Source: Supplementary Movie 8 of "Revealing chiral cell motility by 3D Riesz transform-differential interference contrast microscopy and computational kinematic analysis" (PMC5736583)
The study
The authors develop a label-free way to film cells by differential interference contrast (DIC) microscopy, convert the shadowed images computationally into intensity images (RT-DIC), and measure movement and rotation at each pixel. They apply it to neuronal growth cones and to the amoeba Dictyostelium discoideum.

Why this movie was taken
It is the short-term, high-density 2D recording of Dictyostelium (axenic strain AX2, unlabelled, culture #1), plated in phosphate buffer on glass at 10^5 cells per cm2 and filmed 3-4 h after starvation began. Single field, 330 x 330 µm, x20 lens, one image every 10 s, played at 300x speed. Three versions are presented one after another: raw DIC (gray); DIC with magnitude of velocity (green); DIC with angular velocity (red clockwise, blue counterclockwise). The colours are calculated overlays, not fluorescence. The bright and dark cell edges come from DIC optics. Scale bar 50 µm.

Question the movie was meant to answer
How do single cells move over the glass, and how do speed and turning vary within and between cells?

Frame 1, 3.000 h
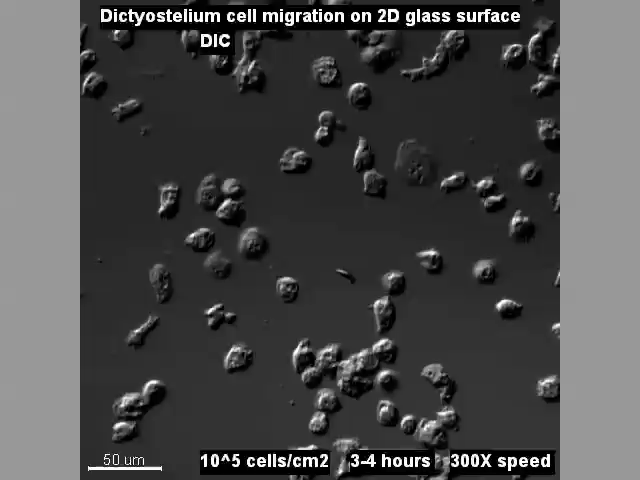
These starving Dictyostelium amoebae are hunting-stage cells about to turn social: each crawls alone, with no fixed front. From other work, Ras and PI3K activity locally drives SCAR/Arp2/3 to build branched actin that pushes out pseudopods, while myosin II contracts the sides and rear and the cell body follows over weak, non-integrin adhesions. Where the next pseudopod forms sets the turning, and the balance of protrusion, contraction and adhesion sets the speed; the recording will measure both within and between cells. Starvation also switches on the cAMP receptors and adhesion proteins used for aggregation, but at 3 h this programme is usually only partly established.

The population fits that intermediate state. Most cells are compact, roughly 15-20 µm across, and point in no common direction, so there is no sign of streaming toward a centre. A few are elongated or drawn out at one end, suggesting polarity, and one is spread thin with its granular contents gathered in the middle, probably because it adheres broadly to the glass. Round pits inside several cells are probably vacuoles. Many cells touch in pairs and small clumps, which could reflect early cell-cell adhesion or simply chance contact at this density. One still frame cannot show which cells are moving.

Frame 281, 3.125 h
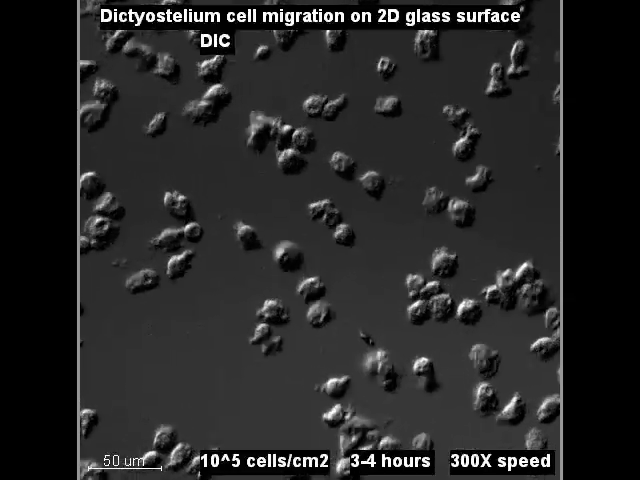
The amoebae are crawling vigorously and changing neighbours faster than they build stable groups. At one image per 10 s this interval covers about 22 minutes, three times what the labels suggest, and by its end almost the whole field has rearranged. The large clump in the lower centre loosens into a row and then scatters, while new clusters form in the lower right and upper centre. The earlier contacts therefore look mostly like transient encounters, which argues against strong cell-cell adhesion at this stage. There is still no shared heading or stream, so no cAMP signal is visibly organising the crowd.

Shape varies as the cells travel: some elongate, one on the right trails a narrow tail, and others are compact with ruffled margins. This fits repeated cycles of actin-driven protrusion and myosin-II rear retraction, though neither protein is visible here. The broadly spread cell soon narrows and no equally flat cell remains, so its spreading was probably a passing state. Cells move too far between views for reliable individual speeds or turning angles.

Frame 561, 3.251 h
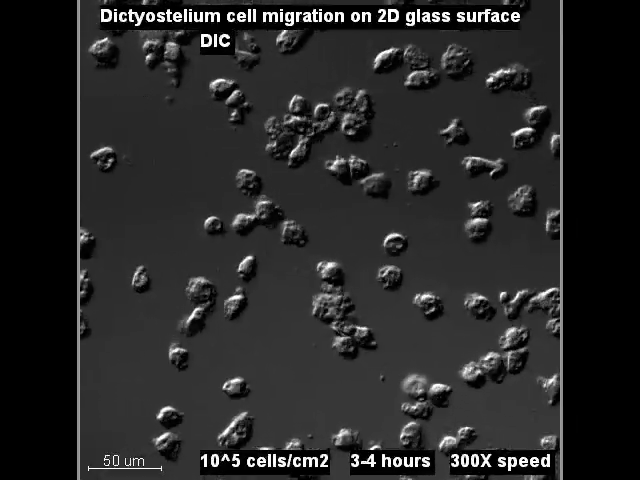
The amoebae keep crawling as individuals and re-sorting their neighbours, but contact now briefly strings many of them together. Early in this interval about eight cells link into a file roughly 130 µm long from the left side to the centre; it sags into an arc and breaks within a few minutes. The tight cluster right of centre is also gone, and by the end about ten cells crowd together in the upper centre. Other short rows and columns appear and break up. Weak adhesion, contact following or a local cAMP cue could form such files, but none lasts long enough to count as a stream.

Shape shows how turning could arise: one cell extends several arms, another is stretched with a knob at one end, and many are rounded. Probably competing actin-rich pseudopods set new directions, while myosin II helps pull in the losers and the rear. A few cells blur out of focus near or over neighbours, suggesting they are partly lifted off the glass, as weak adhesion would allow.

The reshuffling covers about 22 minutes of real time, which is compatible with the roughly 10 µm per minute reported for starved Dictyostelium [PMC2668753].

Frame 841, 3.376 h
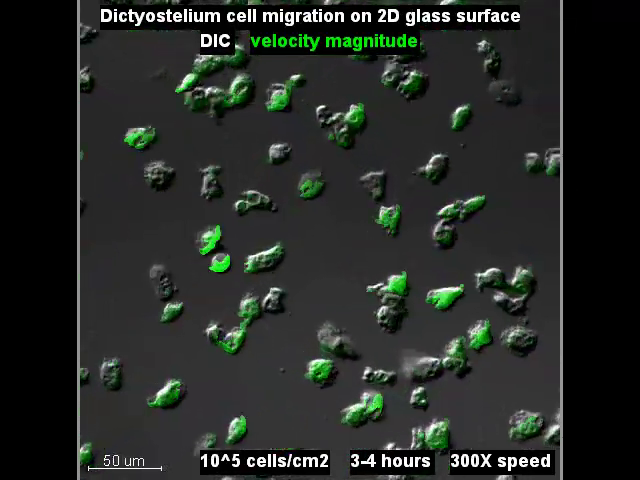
The velocity map shows that these amoebae do not move as uniform bodies: speed differs between neighbours and between regions of one cell. A wedge-shaped cell right of centre is fast almost throughout, as expected when the whole body translates, while a small round cell left of centre is fast only in a crescent around a still region. Such local motion probably reflects actin-driven protrusion, myosin-II retraction or cytoplasmic flow. Magnitude has no direction, so it cannot tell front from rear.

Many cells are nearly still, suggesting bursts and pauses. The thinly spread cell shows little motion, fitting broad adhesion; blurred cells may be under-measured. Touching cells often differ in speed, and the large lower clump disperses, again arguing against collective movement.

The raw recording first runs to the end of its hour, with loose groups, a very flat cell at the top and no stream. The returning clump and spread cell then show that the same hour has restarted with the velocity overlay, so this is not later development. Each version spans the full hour, so real intervals are about three times those between labels.

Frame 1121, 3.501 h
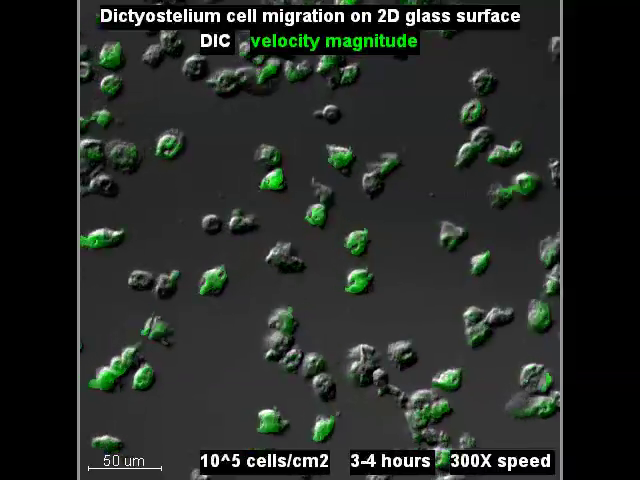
Speed remains patchy, and contact explains little of it. The fastest and the stillest amoebae are both found among single cells, whereas groups are more uniform and on average only about 10% slower. The curved row and chain of touching cells in the lower centre are mostly slow, but a short file at lower left is fast along most of its length, and some isolated round cells are nearly still. Contact inhibition of pseudopods or mutual obstruction may therefore act locally, but contact is not a simple brake. The still round cells have probably paused with little polarised actin protrusion.

Midway, elongated cells at right move fast while lined up on a shared axis, then break into ordinary clusters. Later a file of about eight cells, roughly 130 µm long, links the left side to the centre with fast and slow members next to each other, then breaks. Brief local alignment does occur, perhaps from contact following or weak cAMP cues, but no lasting stream forms.

Within cells, one at the lower right edge is fast only along one margin, and another upper-left cell is fast in a ring around a slower interior. Motion at the edge therefore need not mean the whole body is advancing.

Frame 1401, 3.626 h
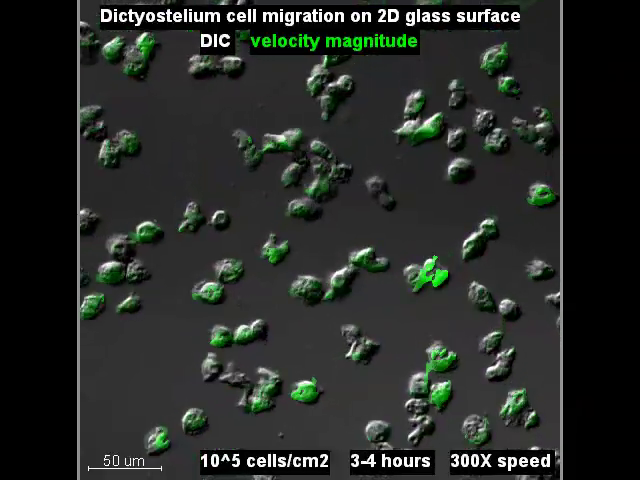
The amoebae keep joining and leaving short-lived files, and joining one does not set a common speed. The crowd in the upper centre is packed and mostly slow, opens into a curved chain, then loosens into ragged groups, with only a few cells or margins moving faster. Probably competing pseudopods and weak contacts pull it apart. It appears to be the crowd I described at 3.251 h, replayed with the velocity overlay, so it is not a new aggregation step.

Shortly before the present view, a fast cell in the lower centre pulls away from a nearly still neighbour, and the thin tether between them parts. Myosin-II contraction or a yielding contact could break it, though force is not visible. A stiff rod about 12 µm long is left lying free between the two cells, so part of the apparent strand was probably debris stuck to them and not a cell tail. Now a very fast, lobed patch right of centre abuts a slow neighbour, perhaps rapid protrusion or retraction. The straight fast strip between two cells at lower right may be a tracking error.

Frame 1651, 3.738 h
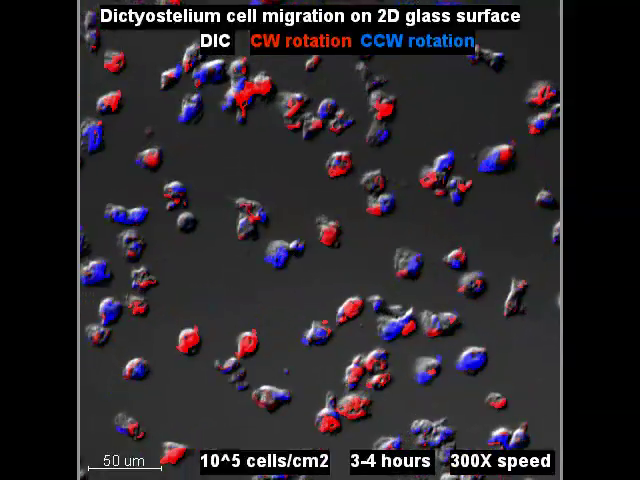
The amoebae turn as they crawl, and different parts of one cell often turn in opposite senses. In a drawn-out cell at upper right, the body rotates counterclockwise while the end turns clockwise. This could reflect competing pseudopods, two flanks moving differently during advance, or cytoplasmic flow. Other cells turn mostly one way: two rounded cells left of the lower centre are clockwise and one at lower right is counterclockwise, as when a single side steers or the body pivots on weak adhesions. Both senses are common, so the population shows no obvious shared handedness.

A narrow cell at right and a small round one at left rotate little, showing that neither elongation nor rounding alone predicts turning. The returning spread cell first shows almost no rotation, consistent with broad adhesion. The returned lower clump and the chain that follows mix both senses before loosening, so contact does not synchronise steering. Their return marks the third showing of the same hour, not later development.

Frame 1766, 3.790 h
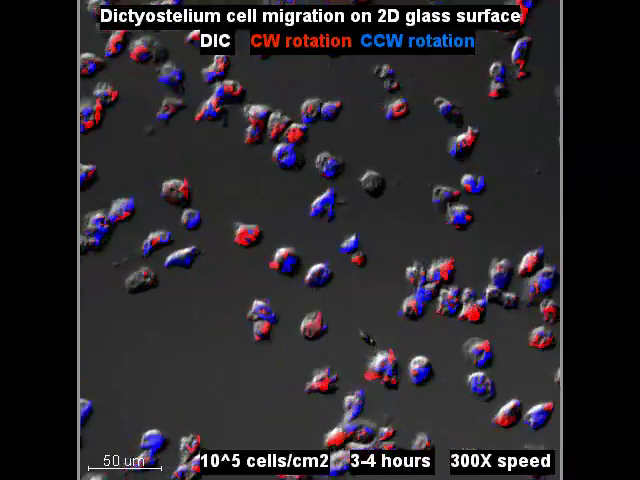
Pausing and turning in these amoebae appear to be set cell by cell, even inside a crowd. Right of centre, elongated cells briefly line up on a shared axis, then bunch into a mixed cluster. Clockwise and counterclockwise patches lie side by side throughout, even within single cells. This is probably the brief alignment I described at 3.501 h, replayed, and it now shows that a common axis does not bring common steering. Contact may orient cells while each keeps its own pseudopod dynamics.

A round cell near the upper centre holds its place through most of the interval with almost no rotation while its neighbours rearrange. It has probably paused with weak actin polarity, though mitotic rounding or poor health could look the same. The narrow cell at right also stays put at first and shortens, probably retracting an end without travelling. By contrast, the drawn-out upper-right cell keeps crawling while its dominant sense flips between clockwise and counterclockwise at least six times in about 3.5 minutes of real time. Its turns are therefore brief swings, short enough to come from single pseudopods, and not a sustained rotation.

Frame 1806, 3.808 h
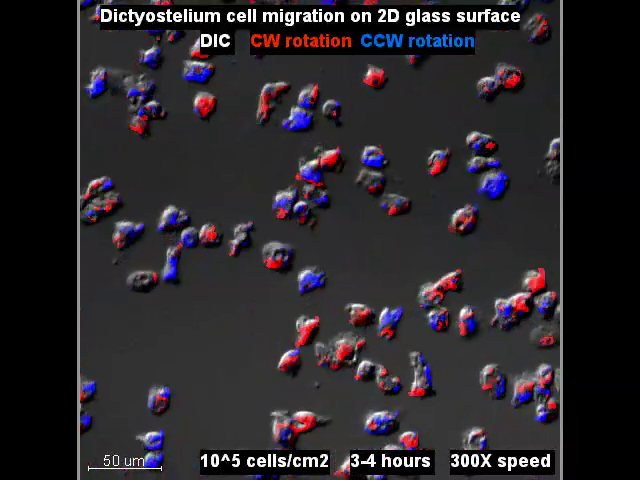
The amoebae can leave a crowd and reverse their steering within one run, so a turn is a transient state of the cell. One cell leaves the top of the cluster right of centre and its dominant sense flips again and again, from strongly counterclockwise to strongly clockwise and back, at least six times in about two and a half minutes of real time. Probably the dominant pseudopod keeps shifting from one flank to the other. Its course stays fairly straight meanwhile: it travels about 28 µm at roughly 12 µm per minute, plausible for Dictyostelium. The cluster behind it opens into loose pairs and singles, again showing weak cohesion.

Shape change and travel also separate: a rounded cell below the cluster stretches into a narrow column almost in place, probably by extending while part of it stays attached.

The quiet round cell in the upper centre holds its position as a neighbour crawls up against it, so contact does not restart it. It does not divide, though this is too brief to exclude mitotic rounding. A second quiet cell at left also barely moves.

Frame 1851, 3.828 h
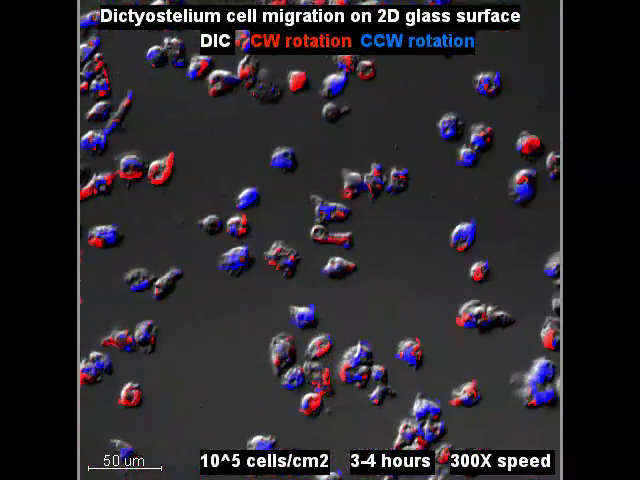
The amoebae keep going in one general direction while their turning flips, so rotation mostly reports brief steering swings. A cell in the upper left crawls steadily toward the upper centre while its dominant sense alternates between clockwise and counterclockwise. It covers about 35 µm at roughly 10 µm per minute of real time. Starved Dictyostelium extends split pseudopods mostly alternately left and right [PMC2668753], and such zigzagging could explain this.

Cells also string together early in this interval: about eight link into a file roughly 130 µm long from the left side to the centre, with both senses mixed along it. It sags into an arc and breaks within a few minutes, so the link is weak. The lower-centre cells gather into a dense crowd, then separate again, so even tight packing remains reversible.

The steady cell ends up beside one that has flattened into a faint, granular sheet, staying put with little rotation before narrowing slightly. Broad adhesion or weak polarity probably stalls it. A small round cell nearby also holds its place and carries a small side projection, perhaps a pseudopod or debris. At left, a stretched cell shortens against the other quiet cell and remains beside it.

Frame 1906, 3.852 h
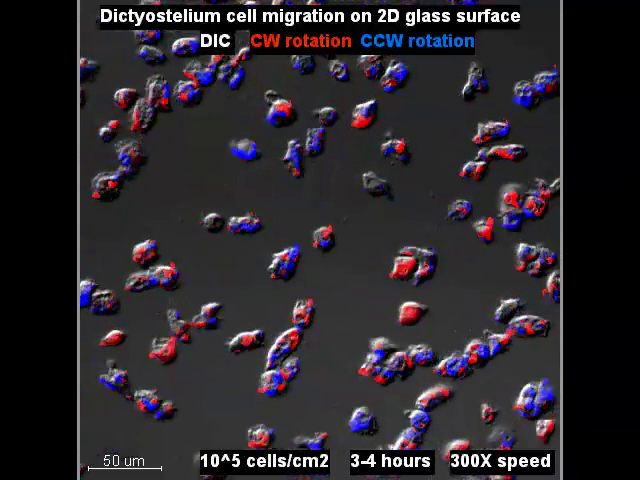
The amoebae again assemble a long file without shared steering. The lower-right crowd opens into an arch, a short file from the right reaches it, and the joined chain, comparable in length to the file that had crossed from left to centre, then breaks into a cluster and a diagonal file of roughly six cells, about 80 µm long. Clockwise and counterclockwise patches alternate along it. Weak cell-cell adhesion or an early, local cAMP signal could hold such files together, but chance contact remains possible.

Just above, two separate cells crawl toward each other from about 45 µm apart until they touch. Mutual attraction or coincidence would look the same.

Below them a cell travels about 55-60 µm, near 13 µm per minute after the time correction, while its rotation flips repeatedly. It extends a tapered tip roughly along its path, supporting persistent travel with alternating pseudopods.

The quiet cells still hold position. At left, a neighbour has remained beside one of them, stretching and turning, so prolonged contact does not restart it.

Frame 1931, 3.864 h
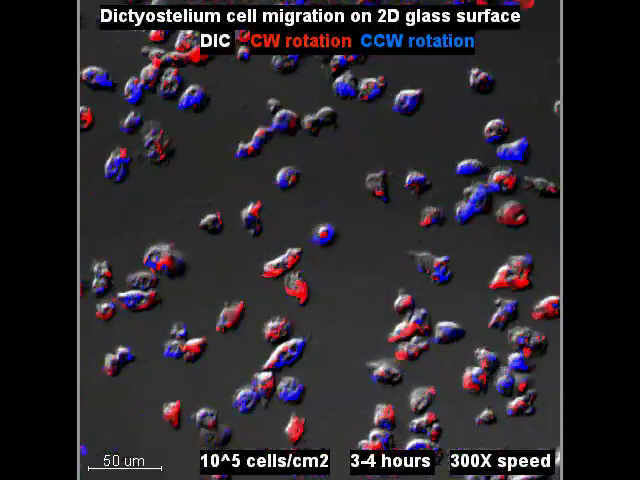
The amoebae undo their long diagonal file almost as soon as it forms, so whatever held it together was weak. The file shortens into a compact group, then opens into loose pairs and singles. The adjoining cluster also narrows and rearranges, again suggesting passing contact rather than a stable cAMP-guided stream.

The two cells that had converged above part just as quickly, which weakens the case for lasting attraction. One crawls about 24 µm into the cluster, roughly 11 µm per minute after the time correction. Its partner stretches into a thin, triangular sheet, then keeps a faint strand behind its body, probably still attached to the glass while myosin II pulls the rear in.

Rotation also occurs without travel. A rounded cell near the centre stays almost in place while its margin goes from clockwise to counterclockwise around a small clockwise core, probably through shifting edge ruffles or cytoplasmic flow; turning therefore need not mean steering. The quiet cell at left still holds position.

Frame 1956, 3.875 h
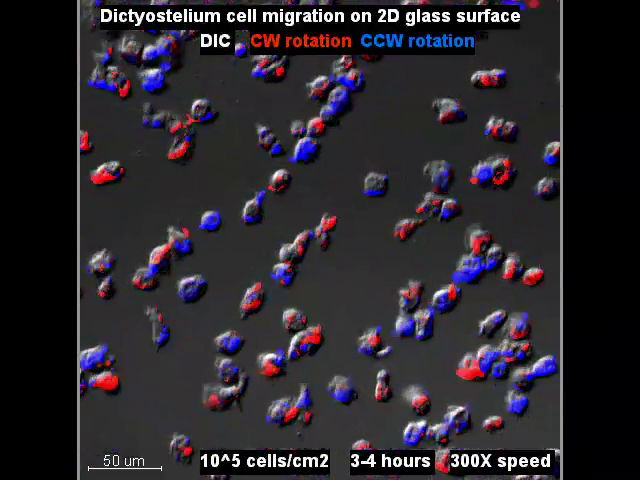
The amoebae now form several loose files lying on roughly the same diagonal: at left, in the centre, in the upper centre and at right. The left and upper-centre files even come to lie nearly end to end. A weak, shared cAMP cue or contact following could align them, but the order is local: taken over all multi-cell groups in the field, the long axes share no common orientation, so coincidence is not excluded. A common axis is also not a common direction, and no continuous stream has formed.

The cell that trailed a strand supports rear retraction. Its strand disappears, its body compacts, and it crawls about 20-25 µm to join cells at right, roughly 12 µm per minute after the time correction. The rounded central cell, which had turned in place, lengthens almost where it stands and becomes the upper end of the central file, probably having gained a polarised front.

Several neighbours at right turn mostly counterclockwise, then clockwise, and some return. Such matches may be coincidence or whole-file bending, because rotation in this version is uncorrelated beyond about one cell diameter. The quiet left cell stays put but now rotates counterclockwise.

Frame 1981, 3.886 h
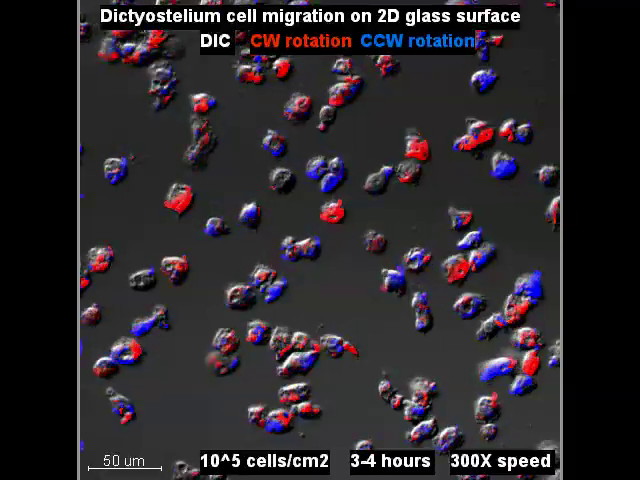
The amoebae first line up across half the field, then abandon the alignment within about a minute of real time. The left and upper-centre files lie end to end as a broken line of about ten cells, roughly 200 µm long, with gaps mostly smaller than a cell. One member is the quiet left cell, which has not moved to join, so chance contributes. The upper-centre part then shortens into a compact cluster, while the central and right files break into groups and singles. Such rapid loss weakens a shared cAMP cue as the explanation. A new short file forms at the right edge on a similar slant, so local contact following remains possible.

Travel stays persistent while rotation fluctuates. A cell to the right of the lower-centre crowd keeps its course for about 25 µm into that crowd, roughly 12 µm per minute after the time correction, as its rotation flips repeatedly. A thin rod goes with it, keeping its length while it swings, so it is probably attached debris. Another rounded cell covers about 25-30 µm toward the old central file, so steady advance does not require an elongated body.

In the upper-centre cluster, touching cells switch together from counterclockwise to clockwise and back, perhaps through mechanical coupling or motion of the whole cluster. A nearby round cell becomes pear-shaped almost in place, extending toward an approaching neighbour. The quiet left cell still barely moves.

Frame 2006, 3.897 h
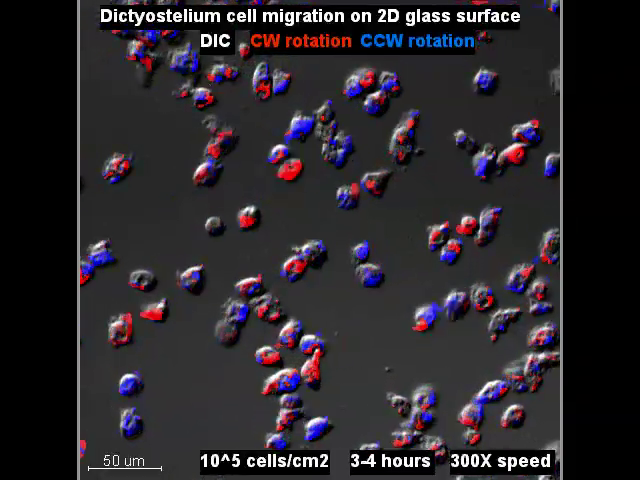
The amoebae both make and break contacts through narrow extensions. Left of centre, a thin strand bridges a gap between one cell and a nearby pair; the cell then moves about 20 µm and joins them. This fits an actin-rich pseudopod leading and the body following, although a strand from the pair would look similar. Above centre, the reverse happens: a tapered cell's neck thins and parts from its neighbours, leaving a compact wedge. Myosin II contraction, or simply the neighbours moving off, could break such a weak link. Another cell soon crawls up to touch the wedge.

Right of centre, a cell leaves its cluster and travels about 25 µm, roughly 12 µm per minute after the time correction. It meets the formerly elongated cell, which shortens almost in place, and a nearly stationary third cell completes a loose file. Files can thus form by arrival, without shared travel. Rotation stays mixed along it, and the quiet left cell still holds position.

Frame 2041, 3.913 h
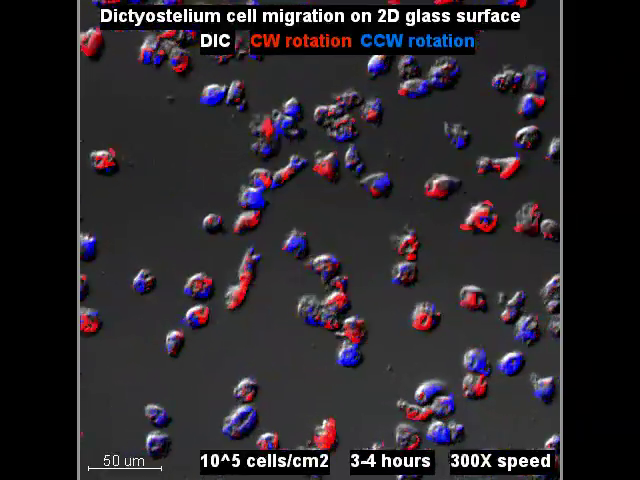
The amoebae again link end to end into a long file, then break it within about a minute by the threefold time correction, so head-to-tail contact is easy to make but still not durable. In the upper centre, two short rows join into a diagonal of about 120 µm, close to the longest touching files seen before. It parts in the middle: the upper half bunches into a cluster, while the lower half bends down until it meets a rounded cell that has barely moved. Contact following, weak adhesion or a brief cAMP cue could join them; clockwise and counterclockwise stretches alternate along the file, so steering remains unshared.

In the centre, separate groups draw into a curved chain of roughly 85 µm. To its left, a body about 40 µm long appears, either one stretched cell or two end to end.

A small round cell at left stays put, yet turns clockwise, then counterclockwise, before quieting. It probably rocks on weak adhesions, though low-motion tracking noise is possible.

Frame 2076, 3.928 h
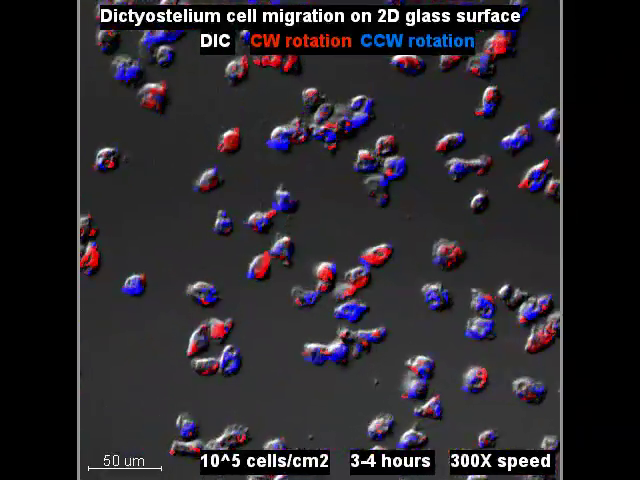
The amoebae separate as readily as they link, and some joined bodies now prove to be two cells. The roughly 40 µm body left of centre parts into an elongated and a rounded cell, favouring end-to-end contact. Right of centre, one compact body resolves into a small cell that nearly stays put and a larger one that crawls about 28 µm away, roughly 12 µm per minute after the time correction. They may have been pressed together or overlapping; late cytokinesis is possible, but no cleavage furrow is visible.

Nearby, a vertical pair splits: the lower cell, then the upper, crawls into the breaking central chain, their rotation fluctuating. A diagonal file at lower right forms and scatters, whereas the upper-centre groups merge and stay clustered, so cohesion varies locally.

A dumbbell-shaped cell at upper right stays about 30 µm long, probably with competing fronts, although division or two touching cells could look alike. The rounded cell left of centre still barely moves.

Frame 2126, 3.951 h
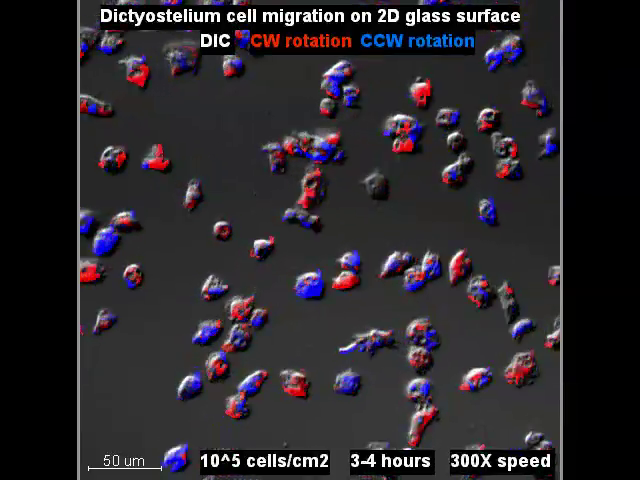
The amoebae can stay connected by a thin strand after their bodies part, and the strand soon gives way. In the lower centre, the contact between two cells narrows to a tether and breaks. One cell backs off, while the other slowly shortens its tapered tail, as myosin-II contraction of a freed rear would do. What stays behind between them is a stiff rod about 12 µm long, which lies alone on the glass for over a minute of real time without changing length. It resembles the rod that earlier travelled with a cell, so it is probably debris caught in the contact and not living tail; a severed piece of tether is less likely. The tailed cell then returns to touch it.

Above, cells join the upper-centre cluster to form a diagonal file of about 100 µm. It lasts perhaps two minutes before bending and breaking up, so cohesion is slightly longer-lived here but still reversible, and rotation stays mixed.

To its right, neighbours crawl away from a faint, probably flattened cell that stays put with almost no rotation. The small cell left of centre rounds up in place, so isolation does not by itself restart movement.

